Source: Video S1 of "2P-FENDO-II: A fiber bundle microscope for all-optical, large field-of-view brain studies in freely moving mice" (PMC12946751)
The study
The authors build a head-mounted two-photon microscope, linked to the bench by a flexible fiber bundle with a miniature objective, and test it for imaging and optogenetic stimulation of neurons in freely moving mice.

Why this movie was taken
It tests imaging without photostimulation in wild-type mice injected with AAV9-syn-jGCaMP7s, a calcium sensor that brightens when calcium rises. Title cards introduce the parts. Sequences 1-3 are recordings from barrel cortex (wS1, layer 2/3; the card says "interneurons"), visual cortex (V1) and cerebellar cortex (CbC), with GoPro video of the mouse in its home cage. They were acquired at 10 Hz and play 10 times faster. The 920 nm imaging laser sometimes appears purple in the GoPro video. The field of view is a circle about 480 µm wide. Sequence 4 combines a drawing of the microscope over the cerebellum, Purkinje cells reconstructed in 3D from a z stack taken while the mouse was head-restrained (green), and the calcium signal recorded later in the freely moving mouse (purple). Scale bar in the last frame 80 µm.

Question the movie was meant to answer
What calcium signals, if any, can be recorded from neurons in each of the three brain regions while the mouse moves freely?

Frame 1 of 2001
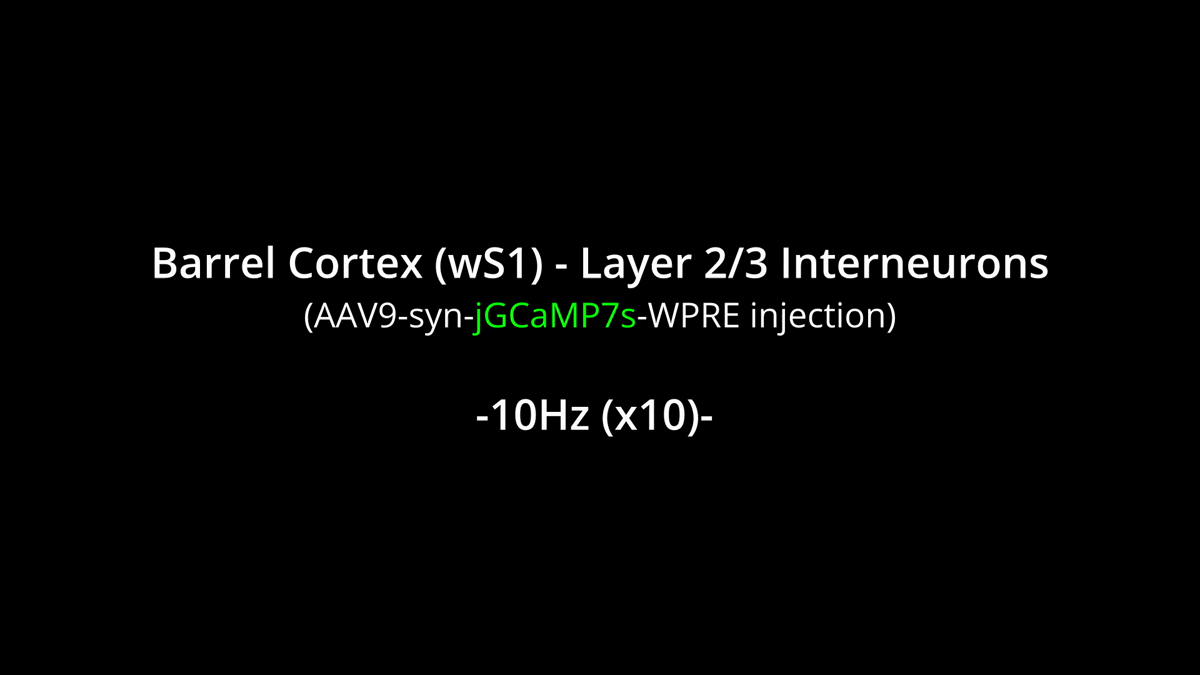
The system is layer 2/3 of the mouse barrel cortex, the whisker part of primary somatosensory cortex. Whisker input reaches it through the thalamus and layer 4. In other work, its excitatory pyramidal cells fire sparsely, while local inhibitory interneurons, often more active, set how strongly and when they respond; whisking and locomotion shift this balance.

When a neuron spikes, voltage-gated channels admit calcium, which binds the calmodulin part of jGCaMP7s and makes the sensor brighten. This sensitive but slow variant can report small spike numbers, yet its signal outlasts the spikes by about a second, so it shows bouts of activity better than individual spikes. At tenfold playback, such a transient will look like a brief flash. The card names interneurons, but the synapsin promoter drives expression in neurons generally, so the sensor alone cannot establish that identity.

The experiment asks whether neurons here, and later in visual and cerebellar cortex, give resolvable calcium signals while the mouse moves freely, with no photostimulation to drive them. Activity should therefore come from the animal's own behaviour and internal state. Only the title card is present so far, so no cell, baseline or behaviour can yet be judged.

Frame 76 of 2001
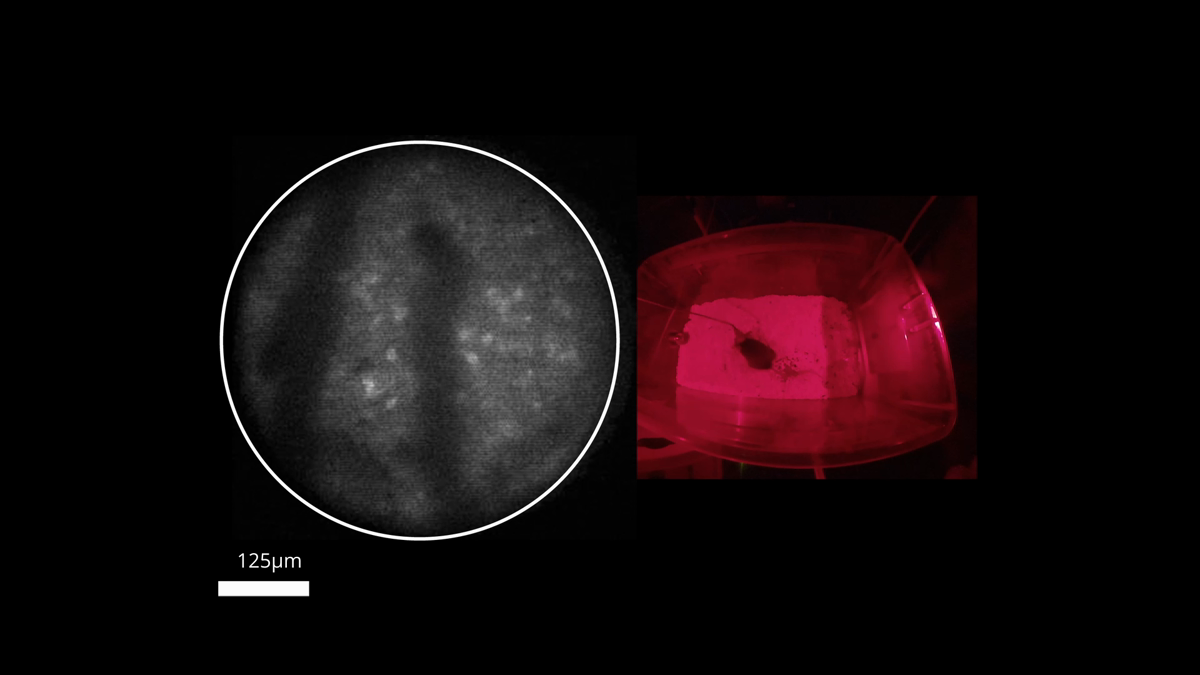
Layer 2/3 of barrel cortex now comes into view in a mouse loose in its home cage, tethered only by the fiber bundle at its head. Groups of compact bright spots, roughly 10-15 µm across, fit neuronal cell bodies filled with jGCaMP7s. The dimmer haze around them probably combines neuropil, the labelled dendrites and axons packed between somata, with out-of-focus fluorescence.

Two broad dark bands part these groups. They are most likely blood vessels, or shadows of vessels on the brain surface: blood carries no sensor, and haemoglobin absorbs and scatters light, so neurons beneath may be hidden rather than absent.

The brightest cells could be firing now, or may simply hold more sensor or resting calcium; one moment cannot separate these. Nor do the round somata show whether they are interneurons or pyramidal cells. Repeated rises and falls in single cells, with neighbours steady, would point to real activity rather than tissue movement.

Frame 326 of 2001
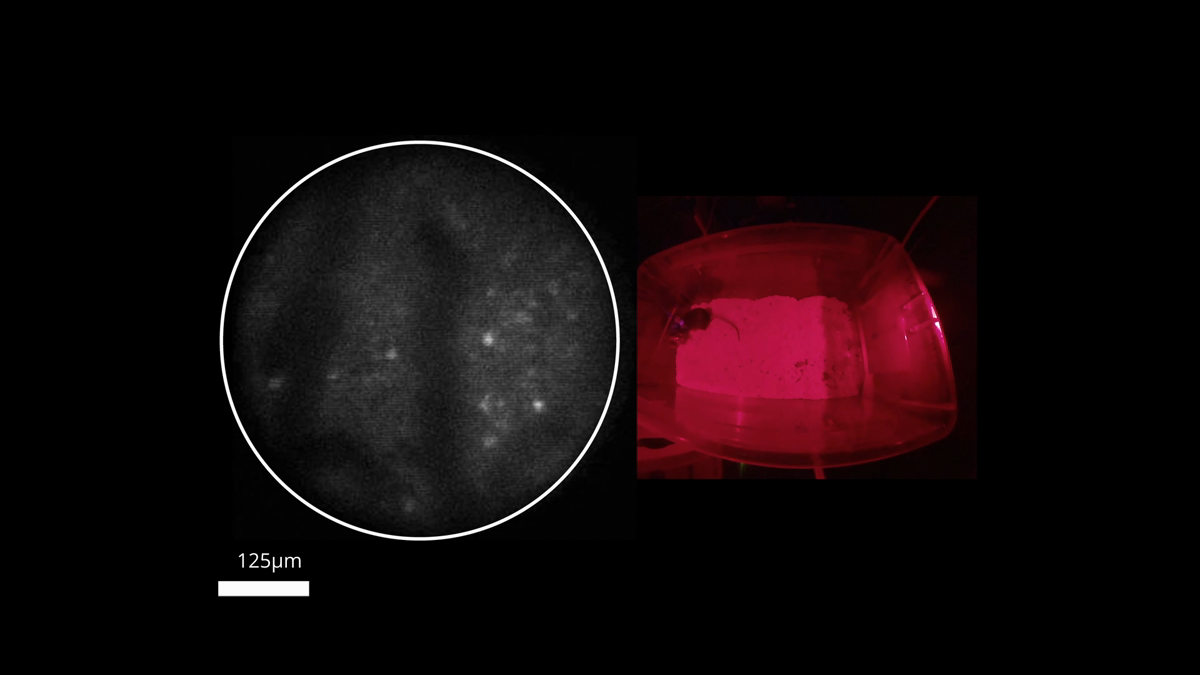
Layer 2/3 neurons now show individual calcium signals, with different cells active at different times as the mouse roams its cage. Just beside the central vessel, one soma brightens, fades, brightens again, dims and recovers. A neighbour roughly 30 µm away follows another course: it is the brighter of the pair while the first is at its faintest, rises with it midway, then is lost as the first recovers. The two courses are almost uncorrelated. With the vessel shadows holding position to within a few micrometres, less than a soma's width, sideways slippage of the tissue cannot explain this. Separate bouts of spiking, each loading jGCaMP7s with calcium, probably do.

A string of cells on the other side of that vessel is bright early and mostly faded by the end, when cells across the vessel stand out instead. This could be a change in the active group, but the haze and vessel edges also weaken, so a small focus shift or tilt may contribute.

The mouse changes place and posture throughout, yet whisker contacts are not resolvable, so no cell can be tied to touch or locomotion. Cell type also remains open.

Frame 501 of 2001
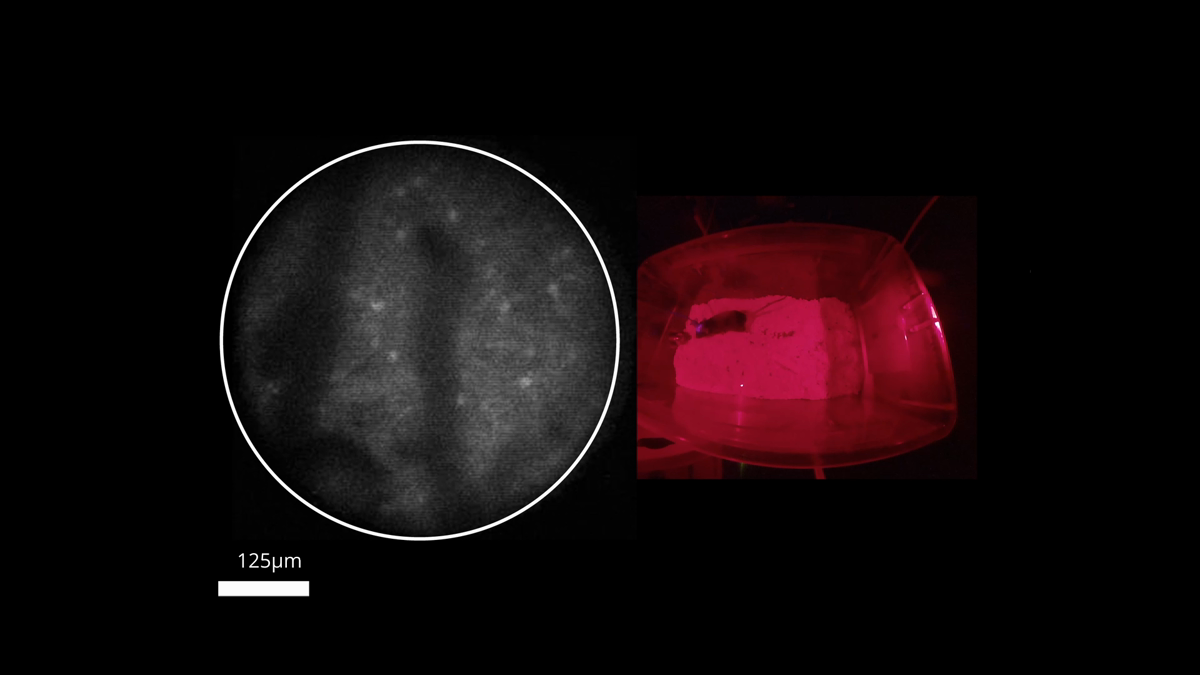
Layer 2/3 stays active as the mouse crosses its cage and returns, and the set of bright neurons keeps changing. One soma beside the central vessel brightens early, is still bright through the middle of the interval, then fades. Across the vessel, a soma that was bright at the start dims well before it, and near the end a different neuron about 35 µm away stands out. These offset courses, with the vessel shadow nearly fixed, strengthen the case for separate bouts of spiking loading jGCaMP7s with calcium.

Midway, cells on both sides are bright together and the haze between them also rises. Locomotion or arousal could raise activity across the population, including in neuropil. By the end, however, most somata have lost contrast while the haze persists, so a small focus shift probably contributes. The partial recovery of the vessel's far side also shows that its earlier fading was reversible, not lasting loss of signal.

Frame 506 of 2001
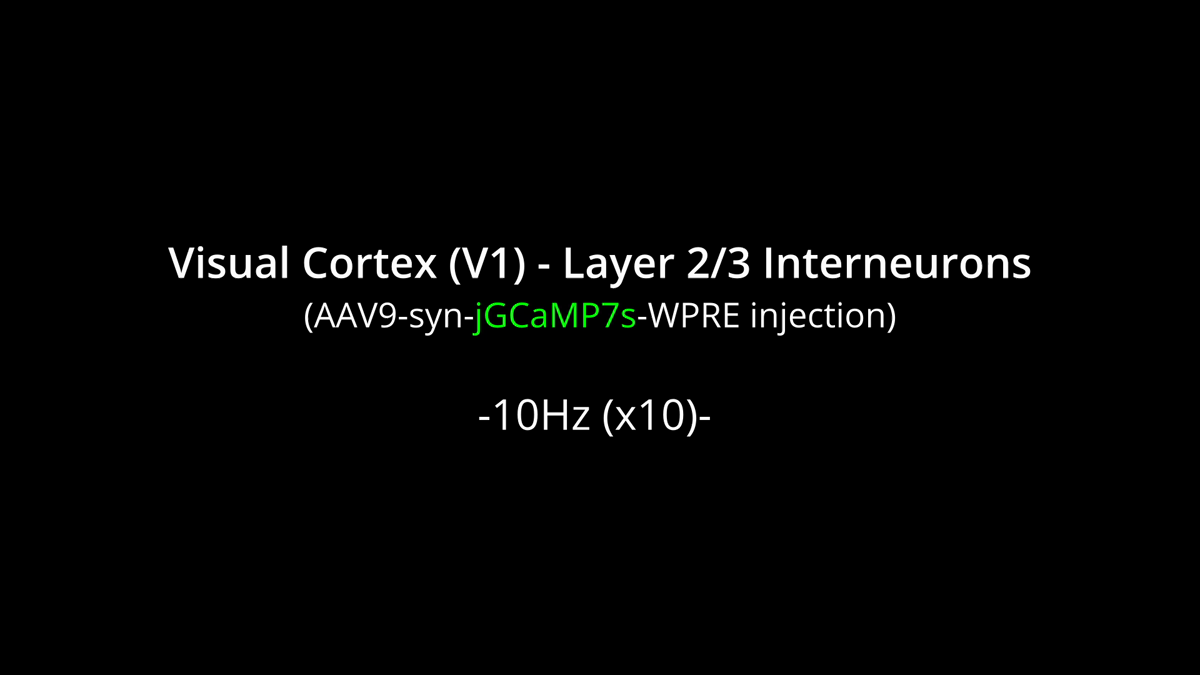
The system changes here from touch to vision: the movie leaves barrel cortex for layer 2/3 of primary visual cortex. Only the title card is present, so no V1 activity can be judged yet. The last barrel cortex view still held distinct somata on both sides of the central vessel, so any focus shift there was only partial.

V1 receives retinal signals through the thalamus, mainly via layer 4. In other work on mice, locomotion and arousal also change its firing strongly, even in darkness, partly through acetylcholine, noradrenaline and local inhibitory circuits. Calcium signals here could therefore follow what the mouse sees, how it moves, or both. If the lighting is again deep red, which mouse photoreceptors detect poorly, visual drive may be weak.

The card again says interneurons, but the synapsin promoter is pan-neuronal, and WPRE only boosts expression, so neither selects that cell type.

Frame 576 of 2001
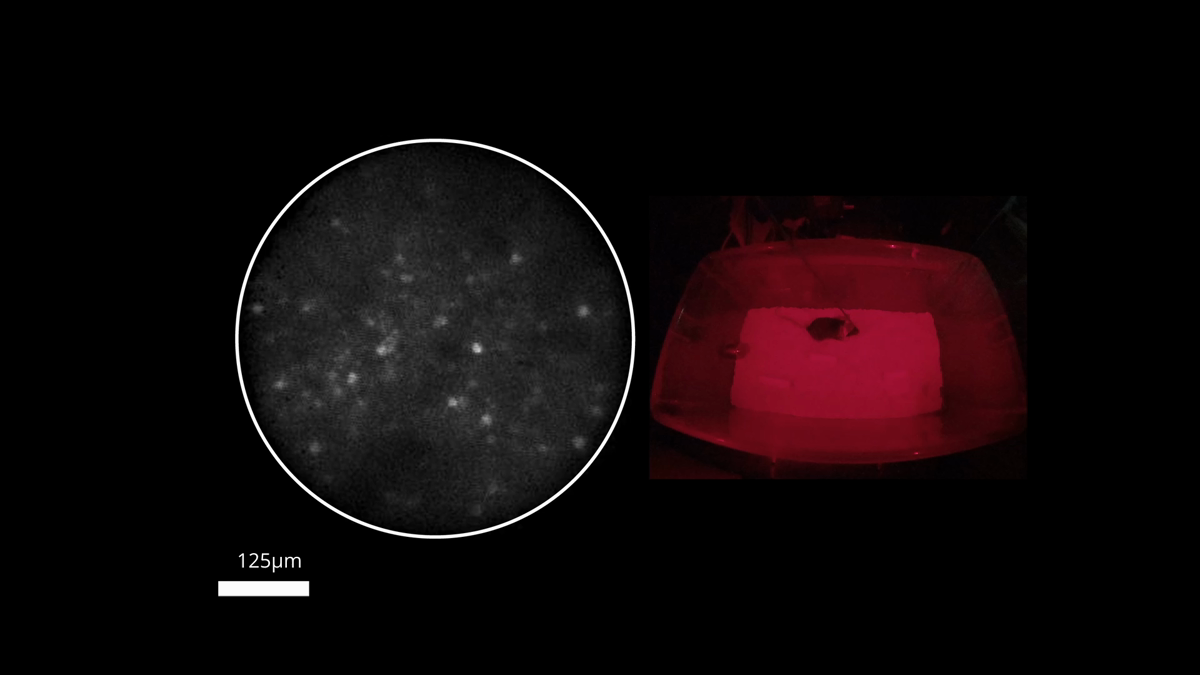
Layer 2/3 of V1 now comes into view, with a few dozen jGCaMP7s-filled somata scattered through dim neuropil and no broad vessel shadow splitting them into groups as in barrel cortex. A vague darker patch near one edge could be a deeper shadow or weaker expression. Some somata cluster tightly while others stand alone. In other work, mouse V1 lacks orientation columns and mixes cells with different visual preferences, so even close neighbours may follow separate courses here.

A handful of cells far outshine the rest, through recent spiking or simply more sensor; this first view cannot tell which. Neurons with low calcium may sit unseen in the haze, so the visible cells are probably a minimum.

The mouse is on its bedding under deep red light, as suspected. Its rods and cones respond poorly to red, so retinal drive is probably weak, leaving movement and arousal as likely influences on any transients that follow.

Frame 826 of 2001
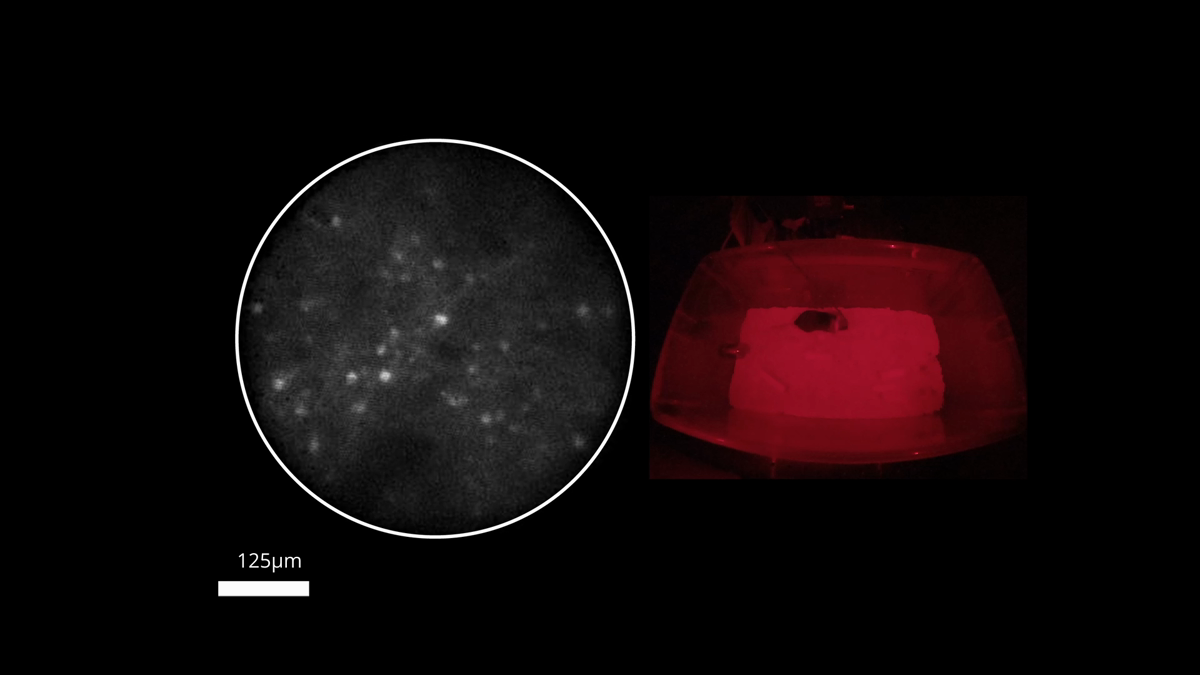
Layer 2/3 neurons of V1 also give cell-specific calcium signals while the mouse roams. One soma, among the brightest at the start, holds through the first half, then dims and is lost in the haze by the end, so its early brightness was not just extra sensor. A neighbour roughly 60 µm away brightens early and stays prominent throughout, far longer than one jGCaMP7s transient should last, so sustained or repeated spiking is likely. A third neuron, near the darker patch, peaks midway and fades; another stands out only at the end.

Many somata and the dark patch stay in place, and the haze changes little, so tissue slippage or overall focus loss explains these opposite courses poorly. They fit the local mixing of differently tuned cells known in mouse V1.

The mouse crosses the bedding, investigates the far wall and returns, but no cell clearly follows its position. Head movement, arousal and residual vision remain candidate drives, and cell type remains open.

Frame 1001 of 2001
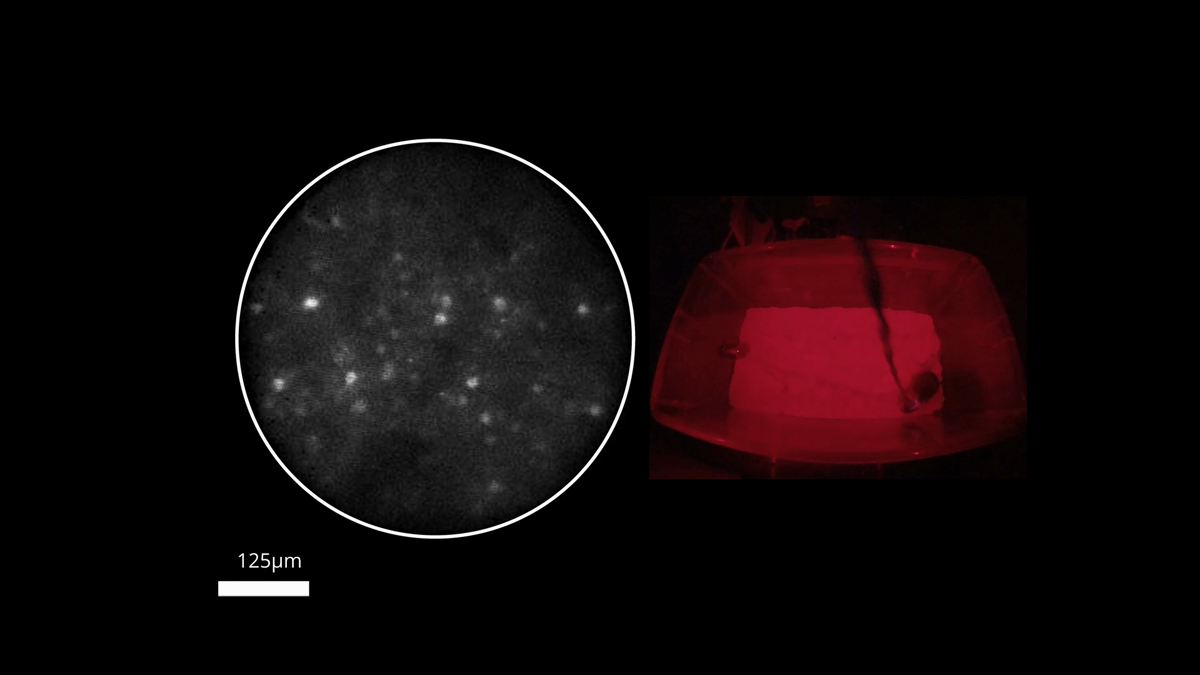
Layer 2/3 of V1 keeps changing its set of active neurons while the mouse shuttles across its cage. One central soma stays among the brightest throughout, and only at the very end does a neighbour about 20 µm away, silent until then, flash to nearly match it. A soma about 100 µm from the central one stays bright through the first half, then sinks steadily toward the haze. Another neuron, barely visible for most of the interval, switches on abruptly late, holds, and finishes as one of the brightest. With the dark patch and steadier somata holding position, separate spiking histories explain these courses better than drift, though small focus changes may still affect the fainter cells.

The mouse visits the same end of the cage early, later on, and at the end. The late-emerging neuron is silent on the first two visits and bright on the last; it switches on just after the mouse leaves the second time and stays bright while the animal is at the opposite end. Place alone therefore does not set its activity. Heading, head or eye movement, arousal and weak visual input could all differ between visits, and so few visits cannot separate them.

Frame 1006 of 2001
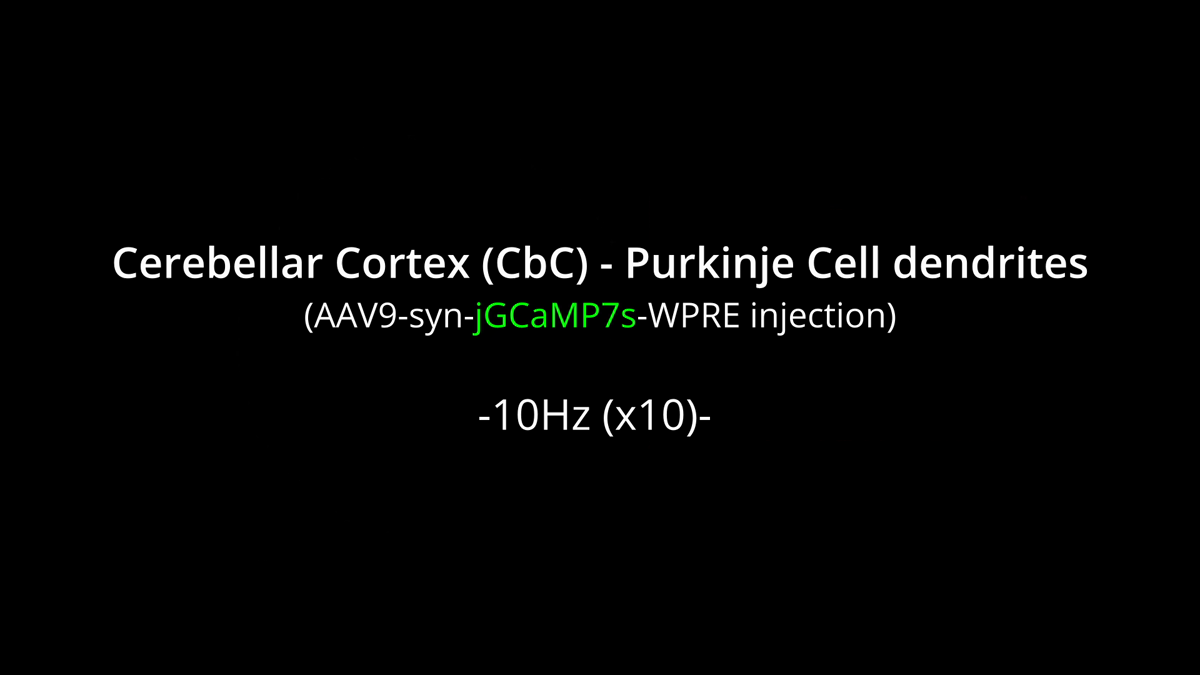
The system shifts from neocortex to cerebellar cortex, where the labelled structures are to be Purkinje cell dendrites. Only the title card is present, so no cerebellar activity can be judged yet.

Each Purkinje cell spreads a flat dendritic fan in the parasagittal plane. Seen from the brain surface, such fans should appear edge-on as parallel stripes, so shape can identify the cell type here even though the synapsin promoter does not, unlike the round somata of barrel cortex and V1.

In other work, one climbing fibre from the inferior olive triggers a complex spike, and voltage-gated channels then flood the whole dendrite with calcium. Simple spikes, fired at tens per second, add much less. Complex spikes come about once per second, so slow jGCaMP7s may blur successive ones together. Neighbouring dendrites often share olivary timing, so bands brightening together would suggest such synchrony, provided tissue movement is excluded.

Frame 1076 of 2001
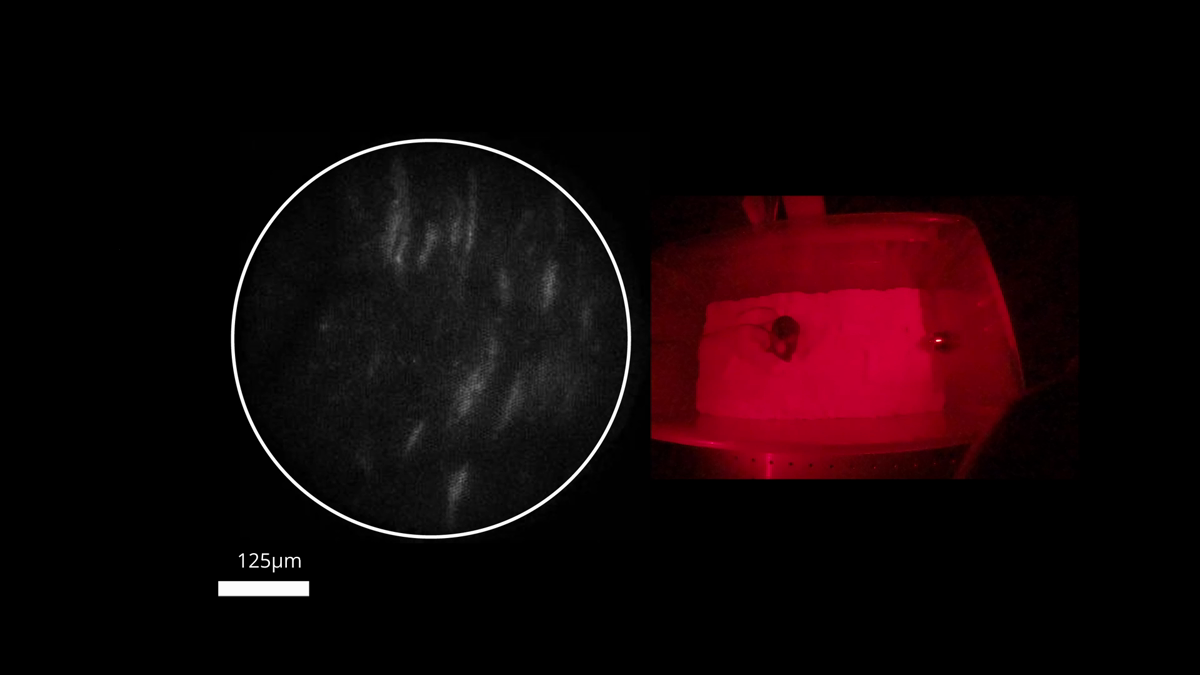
The molecular layer of the cerebellar cortex now comes into view, and its cells have the predicted shape: about a dozen narrow, roughly parallel bands, most 30-80 µm long, the longest near 120 µm, and about 10-15 µm wide. These fit Purkinje dendritic fans cut edge-on, so their long axis should mark the parasagittal direction. Parallel fibres would run across it, and molecular layer interneurons would add small round somata, which are not evident.

The labelled fans are sparse, with one side of the field nearly dark. Purkinje cells there may lack sensor, lie out of focus, or simply be low in calcium. The shorter bands are probably fans only partly crossing the imaging plane, or dendrites with calcium raised in one part.

The mouse is loose on its bedding. This single view cannot separate recent complex spikes from strong expression; whole bands brightening along their length, singly or with neighbours, would favour climbing fibre input.

